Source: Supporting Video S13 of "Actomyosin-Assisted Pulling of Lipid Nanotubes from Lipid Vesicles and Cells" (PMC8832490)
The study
The authors coat a surface with heavy meromyosin, a myosin II fragment that moves actin filaments when ATP is present. Biotinylated actin filaments are linked through streptavidin to the outside of lipid vesicles or living cells, so that the moving filaments exert force on the membrane and may draw it into thin tubes (lipid nanotubes). They compare vesicles and several cell types.

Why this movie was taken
In cells, unlike in vesicles, the membrane is attached to an actin cortex, so the authors stained the cell's own actin and filmed it live in the pulling assay. The opening title card reads "Actin filament dynamics during lipid nanotube pulling of a Jurkat cell (SiR-actin)". Jurkat cells are human T-lymphocyte cells that grow in suspension; here they carry biotinylated cholesterol. One panel, confocal fluorescence. Red: SiR-actin, used to stain intracellular actin. The membrane is not shown in this channel; Video S12 is listed as a DOPE-Atto488 recording. Whether the outer filaments were random or aligned is not stated for this movie. A clock is printed top left (probably min:s; last frame 05:40). Scale bar 5 µm.

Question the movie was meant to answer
How is the cell's own actin arranged, and does its distribution change over time, while the membrane is being pulled from outside?

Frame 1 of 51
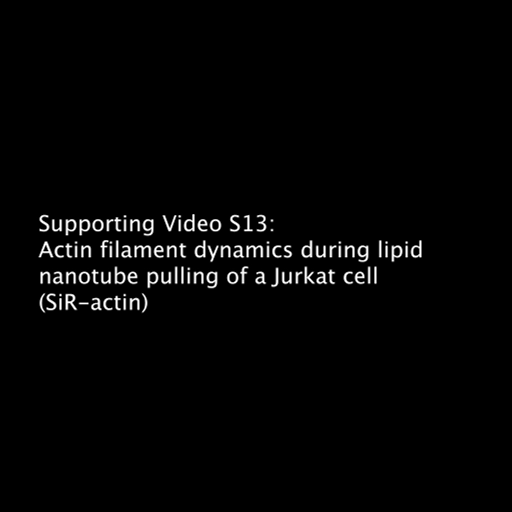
A Jurkat T cell carries a thin cortex of actin filaments and myosin II beneath its plasma membrane. In lymphocytes generally, ERM proteins such as ezrin and moesin tie membrane to cortex, and actin also supports microvilli and ruffles. The cortex turns over within tens of seconds to minutes, so it can rearrange during a recording of several minutes.

Here a second actomyosin system works outside the cell. Surface-bound heavy meromyosin hydrolyses ATP and propels biotinylated filaments, which streptavidin links to biotinylated cholesterol in the membrane. Because cholesterol does not itself anchor to the cortex, the filaments pull mainly on lipid. To draw a nanotube they must overcome membrane tension and bending stiffness, as in a vesicle, and also membrane-cortex adhesion. The membrane might peel away and leave a tube initially free of actin, or the cortex might be dragged along, follow by polymerising, or stay unchanged.

SiR-actin reports the cell's filamentous actin; being jasplakinolide-derived, it can slow turnover at higher doses. The membrane is unseen, so a tube lacking actin would go undetected.

The movie shows only its title card so far, so the cell's starting actin arrangement and whether pulling has begun remain unknown.

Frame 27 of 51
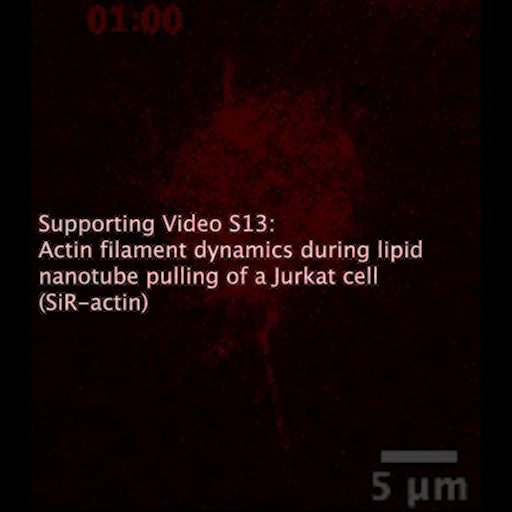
By the clock's 01:00, the Jurkat cell already has filamentous actin in two thin processes at opposite ends of its body. SiR-actin marks one about 3 µm long and another that can be followed for about 10 µm, strongest where it leaves the cell. The body, roughly 13 µm across, carries patchy actin without a clear continuous rim, so this plane probably grazes the cortex near the motor-coated surface. A denser patch lies at the base of the short process, where cortical actin may be gathering or being drawn outward.

Both processes are membrane-bounded: the paired membrane recording of the same cell (Video S12) shows a tube along each, so dye on outer filaments alone cannot explain them. That recording also shows further tubes around the margin in which actin is not yet evident. If the two processes are pulled nanotubes, actin is not excluded from them: cortex could have been dragged in, or actin could have polymerised into the tube afterwards. Their formation was not seen, so filopodia or retraction fibres remain possible, and the picture is still fading in, so weak signal does not mean little actin.

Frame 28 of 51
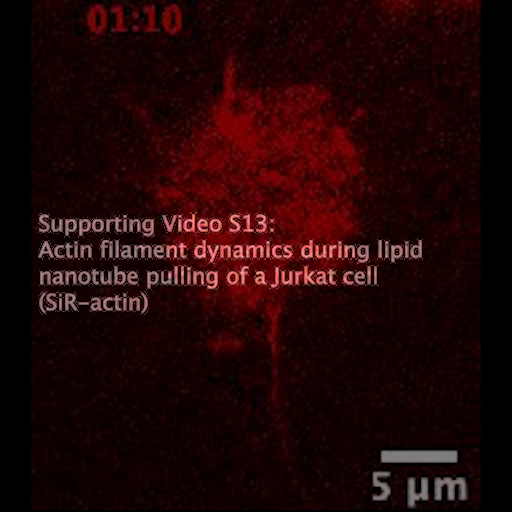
The long actin-containing process is being rearranged within 10 s: the bend near its base has gone, and the proximal part now runs straight from the cell, having shifted sideways by about 0.6 µm. The membrane recording of the same cell (Video S12) shows that a flap of membrane beside the base joined the process at the bend, and that the flap has now narrowed. A sideways load from the flap has therefore probably relaxed, leaving tension along the process to straighten it; outer filaments pulling harder from the far end could do the same. SiR-actin can now be followed about 12 µm outward, but the membrane tube reaches equally far at both times, so the gain comes from the brightening picture and not from growth.

The short process keeps its position and approximate length, and the dense actin at its base persists, so this cortical patch is not a momentary fluctuation. The cell body's actin remains patchy, with no clear loss from the cortex as the long process moves. The overall rise in signal cannot be read as polymerisation.

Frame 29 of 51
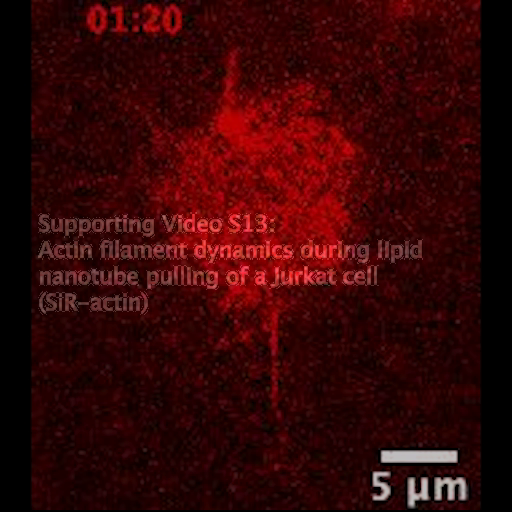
The Jurkat cell's actin keeps its overall layout, and the clearest change within these 10 s is beside the base of the long process. A separate actin spot seen there 10 s ago has gone, and diffuse, ragged signal now lies between that place and the body. The membrane recording of the same cell (Video S12) shows the flap at this site breaking into small lobes, so a membrane fold and its actin are probably collapsing together, which is fast but normal for lymphocyte actin.

The dense patch near the short process has not condensed. It stays about 3 µm across, and its brightness relative to the body is little changed since 01:00, so it behaves as a stable actin cluster rather than one being gathered by load.

The long process stays straight in the same position, so the straightening was not a momentary swing and sustained tension or fixed attachment is more likely. Its actin is clear for about 6 µm, then becomes faint and ends after about 9 µm, although the membrane tube continues. Filaments therefore thin out toward the tip. The short process tip appears about 0.4 µm further out, too little to call growth.

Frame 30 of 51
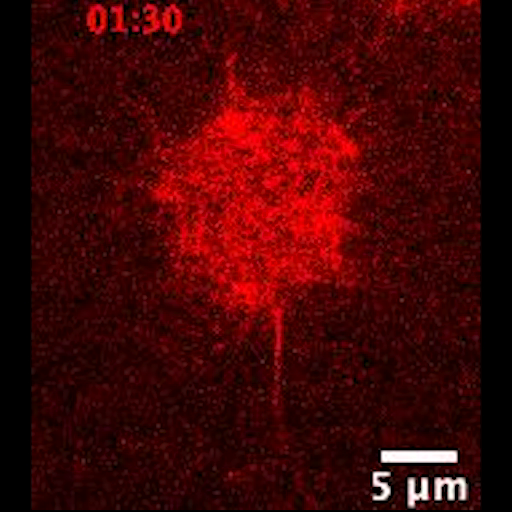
The Jurkat cell now shows that its membrane tubes differ in how much actin they hold. The short process loses SiR-actin relative to the body even though the picture has brightened and the title has cleared, while the membrane recording of the same cell (Video S12) shows its tube intact. Its filaments may be disassembling or flowing back into the cortex.

The long process remains straight and is probably still under tension. Its actin falls from the base outward and is hard to follow beyond about 9 µm, whereas the membrane continues, forks and runs on as two arms with only weak actin. A fork suggests that the tube is drawn in two directions at its far end, as outer filaments could do. On one flank the membrane already forms a tube about 6 µm long with almost no actin in its outer part. The two actin-marked processes are thus the actin-rich members of a larger set.

The dense patch keeps its size and brightness as the short process dims, so it does not follow actin in that process. The ragged actin beside the long process's base has largely gone. Elsewhere, actin-rich patches dot the margin, so enrichment is not unique to pulling sites.

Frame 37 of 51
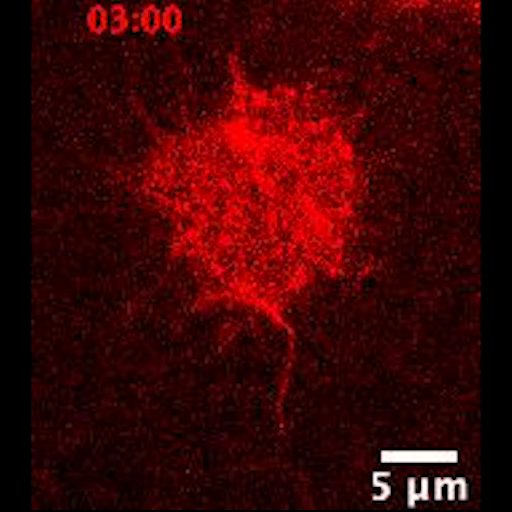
The Jurkat cell's cortex is drawn outward as its long process is bent sideways late in this interval. The process stays nearly straight until about 02:30; by 03:00 it bends sharply near its base, about 0.8 µm to one side, with its far part held. The membrane recording of the same cell (Video S12) shows the body tapering as a cone to that bend and the distal fork staying in place. This looks more like a sideways pull or attachment near the base than simple loss of tension. From 02:40 an actin band follows the cone's concave margin and by 03:00 runs continuously into the process, so cortex and process appear mechanically joined, although local polymerisation could add to the band.

On the flank, the tube that was poor in actin now shortens and gains it. Its outer part shows little SiR-actin until 02:20; from 02:30 actin is clear inside as the tube bends and shrinks to about 3 µm by 03:00. Actin can thus enter a membrane tube that already exists, and may help retract it.

The short process partly regains actin by 01:40-02:00 and then fluctuates, so its dimming was not steady disassembly. The dense patch nearby stays unchanged.

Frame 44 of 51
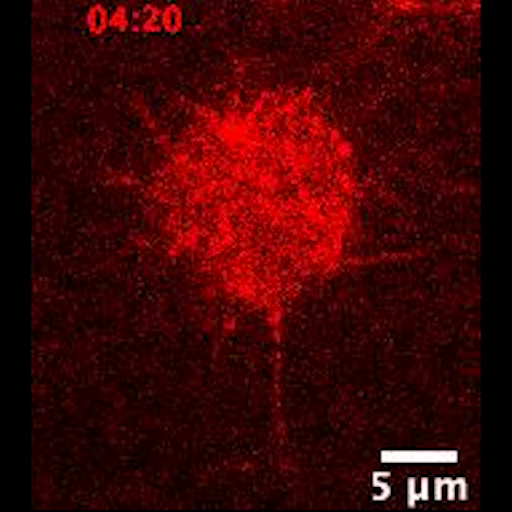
The Jurkat cell re-extends its flank process with actin inside, while a nearby tube forms without detectable actin along most of its length. The membrane recording of the same cell (Video S12) shows that the flank tube already existed and had shortened by 03:00; from 03:10 to 04:00 it lengthens again to roughly 5 µm and SiR-actin advances with it. Polymerisation inside the tube or cortex dragged along could both do this.

On the same flank, nearer the short process, the membrane recording shows a new tube lengthening by about 4 µm between 03:30 and 03:40. Actin marks its base, but farther out SiR-actin stays near background although its membrane signal approaches the flank tube's. Advance near 0.4 µm/s without visible filaments fits external pulling better than filopodial growth.

The long process stays bent until 03:30, when a small spur points outward from the bend, and is straight by about 03:40-04:00. A sideways attachment has probably let go, and the cortical arc disperses. Its actin still fades out at about 9 µm, short of the fork.

The short process loses actin while its membrane tube persists, and the dense patch remains. The body shows no general actin loss, so remodelling stays local.

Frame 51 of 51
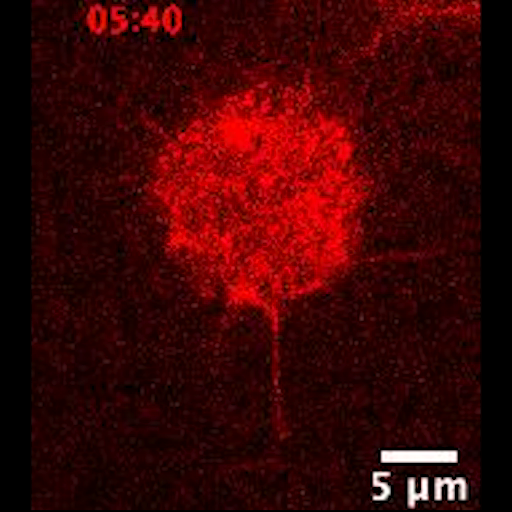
The Jurkat cell ends with its cortex still rearranging around the long process, which stays anchored at its forked end and nearly straight. By 05:40 actin again forms a concave margin running into its base, as near 03:00, which fits cortex repeatedly loaded or contracting there.

At 04:30 an actin strand appears beside the opposite flank, bright for about 6 µm and fading out after about 9 µm. In the membrane recording of the same cell (Video S12) no tube follows it outward, but its inner end meets the tip of a short tube. By 04:40 the strand is a short, turned segment and a thin membrane tube nearly 5 µm long extends across that place; by 05:00 both are mostly gone. A motor-driven outer bundle carrying dye, briefly drawing out membrane, is the likeliest reading, although a fast-moving cell process caught differently in the two channels could look similar.

The new flank tube lengthens to about 10 µm at 04:40 and persists with little or no actin in its outer part, while the neighbouring flank process keeps its actin at a fluctuating level. The short process's actin is nearly gone by 05:30 although membrane tubes remain there. The dense patch persists and may be an internal pool, such as centrosomal actin. Actin content thus differs from tube to tube, without general loss from the body.

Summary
The Jurkat cell has a contractile actin cortex inside its membrane, while myosin-driven actin filaments are meant to pull on cholesterol anchors from outside. Force on the lipid could drag the cortex along or peel membrane away from it. The paired membrane recording of the same cell (Video S12) allows actin and tubes to be compared.

At 01:00 the cell already has a short and a long process, both membrane-bounded and containing SiR-actin. The long process straightens by 01:10, is bent sideways near its base by 03:00 as an actin arc gathers there, and is straight again by about 03:40-04:00. Its actin fades outward over about 9 µm, while the membrane continues into a fork. A concave margin returns by 05:40.

A flank tube is poor in actin until 02:20, gains actin from 02:30 as it shortens, and re-extends with actin between 03:10 and 04:00. Beside it a new membrane tube lengthens by about 4 µm between 03:30 and 03:40 and stays almost free of detectable actin beyond its base. The short process loses most of its actin by 05:30 while membrane tubes remain there. A dense patch near it persists. A strand beside the opposite flank appears at 04:30 and is mostly gone by 05:00.

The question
The cell's actin is patchy across the body and extends unevenly into its tubes: strong near the base of the long process, weak in its forked arms and near background in the new tube. Its distribution changes locally within tens of seconds (frames 35-37, 38-44, 51). The body's mean signal changes little from 01:30 to 05:40, so tubes form and move without visible general loss of cortical actin.

Actin is therefore neither excluded from tubes nor needed along a whole tube. It can enter one that already exists and leave one that persists. In tethers pulled from axons, actin likewise invades the tube, thins toward the tip and retracts (PMC13578904).

External pulling is supported but not proven. The new tube advances at about 0.4 µm/s without visible filaments, the long tube is forked as tubes from vesicles also are (Video S7), and a cell without biotinylated cholesterol bears only short spikes (Video S10). Outer filaments are not separately labelled, S10 is not an actin recording, and frames before 30 are fading in. SiR-actin derives from a filament stabiliser and could alter the dynamics.

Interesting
1. Neighbouring tubes on one flank differ in actin: the outer part of the new one reads about a tenth of the other's signal, indistinguishable from background, although its membrane signal is not much weaker. Fast pulling may detach membrane from cortex before actin can follow. High confidence in the difference, moderate in the cause. Test: pull at different speeds, by changing ATP, and measure when actin enters.

2. The flank tube gains actin as it shortens, then lengthens with actin inside. Actin may polymerise into it or be drawn in with cortex. Moderate confidence in the order, low in the mechanism. Test: inhibit formins or Arp2/3 in cells washed before the assay, and use a non-stabilising actin reporter.

3. A cone of cortex points to the bend in the long process at 03:00, and a small spur there precedes straightening. A sideways pull transmitted to the cortex would explain both. Moderate confidence. Test: label outer filaments separately and image myosin II light chain.

4. The dense patch holds its place and brightness while the nearby process loses actin, and membrane is not enriched there. It may be the centrosomal actin known from resting lymphocytes (PMC4802043) or a stable cortical cluster. High confidence that it persists, low about its identity. Test: z-stacks with a centrosome marker.

